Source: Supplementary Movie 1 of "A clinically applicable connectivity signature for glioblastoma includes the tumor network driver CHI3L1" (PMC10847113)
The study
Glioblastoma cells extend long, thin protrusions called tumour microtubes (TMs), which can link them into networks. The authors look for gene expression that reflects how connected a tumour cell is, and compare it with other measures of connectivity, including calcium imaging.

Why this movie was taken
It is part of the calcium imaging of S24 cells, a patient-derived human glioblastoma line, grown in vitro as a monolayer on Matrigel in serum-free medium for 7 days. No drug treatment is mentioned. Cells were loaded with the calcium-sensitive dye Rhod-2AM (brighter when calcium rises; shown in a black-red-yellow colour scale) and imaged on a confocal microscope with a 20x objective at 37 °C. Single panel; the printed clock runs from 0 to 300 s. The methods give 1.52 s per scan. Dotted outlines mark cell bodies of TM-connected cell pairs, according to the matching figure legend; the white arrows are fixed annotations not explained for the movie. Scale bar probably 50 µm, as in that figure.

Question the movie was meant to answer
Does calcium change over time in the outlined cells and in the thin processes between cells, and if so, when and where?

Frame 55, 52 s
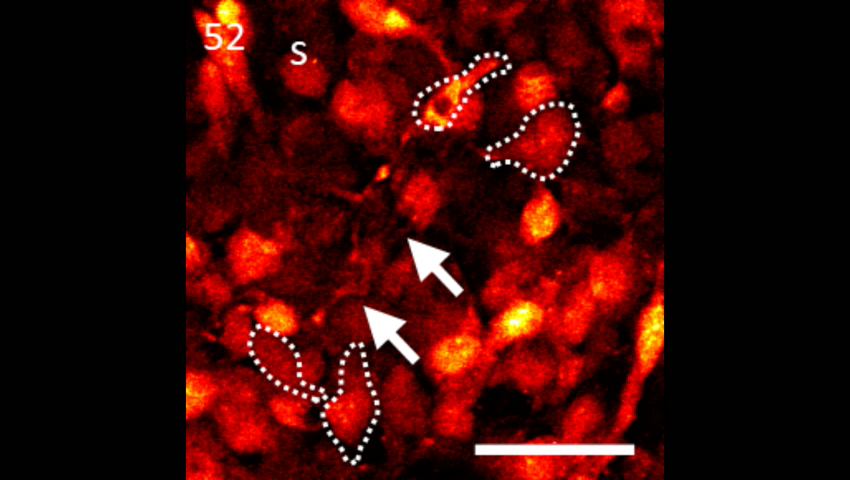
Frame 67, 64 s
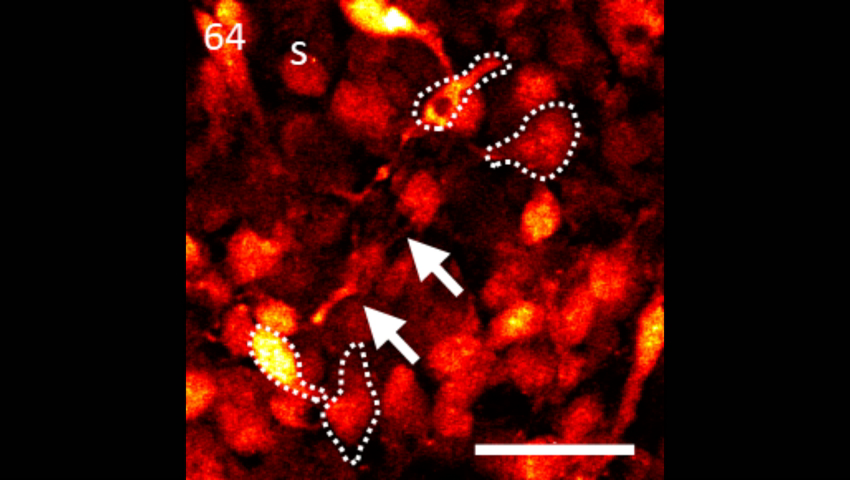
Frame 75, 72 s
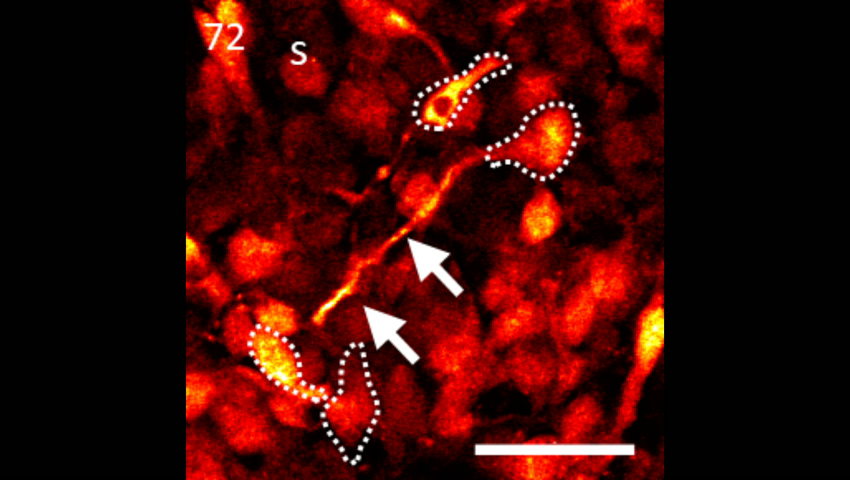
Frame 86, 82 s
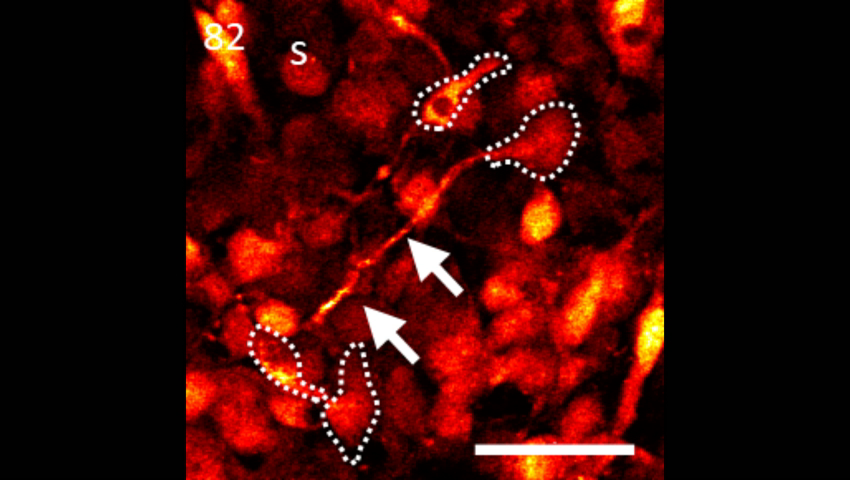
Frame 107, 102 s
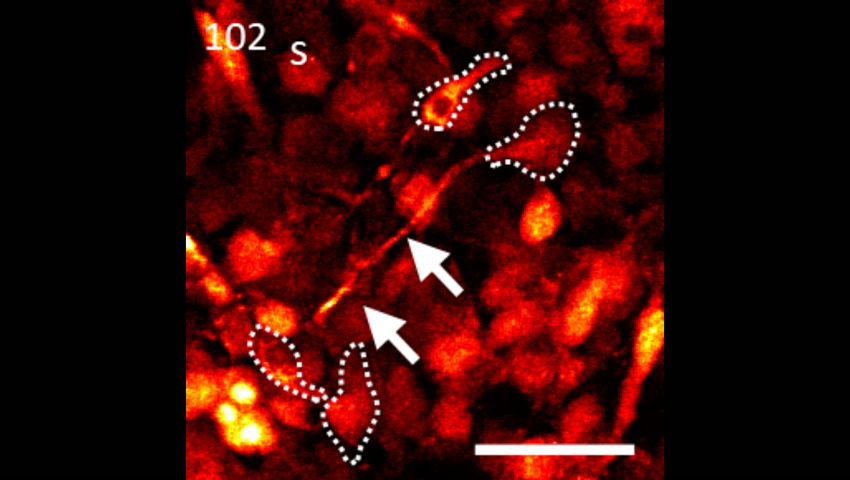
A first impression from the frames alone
A rhythmic cell is followed by its bridged neighbour with a nearly constant delay, on some cycles only. Seen, using peak times in the notes and these frames: one cell peaks near 54, 106, 148, 195, 248 and 290 s. Its bridged neighbour peaks near 124, about 168 and about 266 s, lagging by roughly 18-20 s each time. They fire almost together near 52-54 s, and no clear neighbour surge appears in the sampled frames at 210-222 s after the 195 s spike. The notes said the bridge does not enforce co-firing; they did not consider a fixed delay with skipped beats. Inference: slow IP3 passage, ATP signalling or partial phase locking of two oscillators with different recovery times could give delayed, intermittent following. Three lags are few, so chance remains possible.

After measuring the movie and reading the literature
Delayed following between two glioblastoma cells is unproven
In one pair of neighbouring tumour cells, three of one cell's four calcium spikes came 14 to 20 seconds after a spike of the other, but two independent cells with similar rhythms would give spacing this even about half the time.

This is one pair of cells in one movie, and nothing here tests cause.

Among the crowded cells right of the arrows lie two neighbours about 24 um apart. Read at all 151 distinct images, cell A spikes six times (54, 106, 148, 196, about 247, 290 s) and cell B four times (56, 124, 170, 262 s). A is a good rhythm (mean 47.1 s, CV 0.10). Three of B's four spikes follow A's, and B skips after 196 s, as the first reader saw.

The delay is less constant than claimed: 15.7, 20.4 and 14.0 s from half-rise times. In the remaining event B rises about 1 s before A, within the sampling step. Of A's five scorable spikes, three have a delayed follower and two do not.

Is communication needed? B's last three spikes fit a 46.1 s beat with one missing, close to A's period. Unconnected oscillators of similar period hold whatever offset they have for minutes. Sliding or shuffling B's train gives three lags this tight in 46-89% of trials, and an independent skipping oscillator in 62%; only a non-rhythmic null is lower, at 15%. Trace correlation peaks at +16 s with circular-shift p=0.11. But the lag test detects an injected delay with 1 s jitter only 27% of the time. Coupling is unproven, not disproved.

The bridge gives little support. The strip between the somata brightens on 3 of 3 isolated B spikes. On A spikes one point shows 0 of 5 responses and another 1 of 5, weak, at 106 s. It behaves as B's own process. IP3 or ATP would be invisible.

Some measurements lean the other way. B's baseline creeps up after A's spikes at 106 and 246 s, the latter in the top 2% of quiet windows; it falls after the other three, and the mean is zero. A's three cycles containing a mid-cycle B spike are all shorter than the two without, but p cannot go below 0.1.

The source paper does not mark or discuss this pair; Fig. 3 outlines two others, and its 4-25 um/s rule would exclude lags above about 6 s at this distance. The nearest paper opened, PMC11457690, already reports periodic S24 cells and sequential traces elicited by one. Stochastic calcium spiking can explain irregular beats (PMC2917103). A fixed delay near 20 s is reported between islet alpha and beta cells (PMC9240067).

Verdict: spikes and skip are seen, the lag is loose, and coincidence of two similar rhythms is the best account (about 75%).

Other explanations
1. Weak coupling or partial phase locking, in either direction (gap junction, IP3, ATP). About 20%. For: close neighbours, similar periods, correlation peak at +16 s, B ramps after 2 of 5 A spikes. Against: not distinguishable from shifts; mean B response zero. A calcium-silent messenger would not be seen. Variant, B advances A: 3 A intervals with a mid-cycle B spike (41.6, 48.0, 43.3 s) are all shorter than 2 without (52.1, 50.5 s); exact p=0.1, the smallest possible.
2. True fixed-delay relay with failures. About 3%. Against: lags 14-20 s, 1 of 4 B events not delayed, 2 of 5 A spikes without a delayed follower. Implied speed about 1.2-1.7 um/s (24 um over the lag, inference) is below the paper's 4-25 um/s window.
3. Common driver. About 2%. A, B and the right-edge cell all rise at 52-54 s; 1 event, not testable.
4. Bleed-through or display artefact. Rejected: B's soma stays flat on A spikes and spike times differ.

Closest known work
Nearest: PMC11457690 (opened): S24 monolayers contain periodic pacemaker-like cells (14 mHz, falling to 10 mHz under TTFields) and sequential traces elicited by a periodic cell. Same line and class of rhythm; A is about 21 mHz. In what I read it gives no fixed delay with skips. What would be left as new is only that delay, and it is not established here.
PMC11269341 (opened): review of Hausmann et al. 2023; KCa3.1-dependent pacemaker-like glioma cells pass oscillations to the network. The primary paper was not found in a check and not read.
PMC6213908 (opened): glioblastoma calcium oscillations with periods of several tens of seconds.
PMC2917103 (opened): calcium oscillations as random spikes plus a refractory time, compared with astrocytes; accounts for irregular beats without coupling.
PMC9240067 (opened): islet alpha cells activate about 20 s after beta cells with a fixed delay, attributed to paracrine interaction. Same pattern in kind, different tissue.
PMC10847113 (source, opened): transfer along TMs, not this pair.

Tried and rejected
- Field-wide search: 45 of 160 ordered pairs (leader at least 4, follower at least 3 detected events) had three lags within 8 s, including cells 200-500 px apart. Peak lists are automatic and many cells event-rich, so this only shows that such runs are common.
- Four-event phase concentration R=0.54: null p 0.56-0.95.
- Bleed-through, drift, global brightness: rejected.
- Subthreshold B response to A: mean 0.0 over 5, 2 up and 3 down.
- Positive controls: injected fixed delays gave median ranges of 1.0-1.8 s for 0-1 s jitter, against 6.4 s observed; the difference image does show B's process on B spikes. Trace correlation on the paper's pair 1 gave r=0.53 at +6 s, but its best lag flipped sign after smoothing (circular p 0.19); pair 2 gave 0.14-0.20 (p 0.65). Trace correlation over 300 s is therefore weak even for the paper's own pairs, and its failure for A-B counts little.
- 1.52 s in Methods v 2 s per image was not resolved; a uniform rescaling leaves interval ratios unchanged.
- Not run, not possible here: longer recording, ablation, blockers.

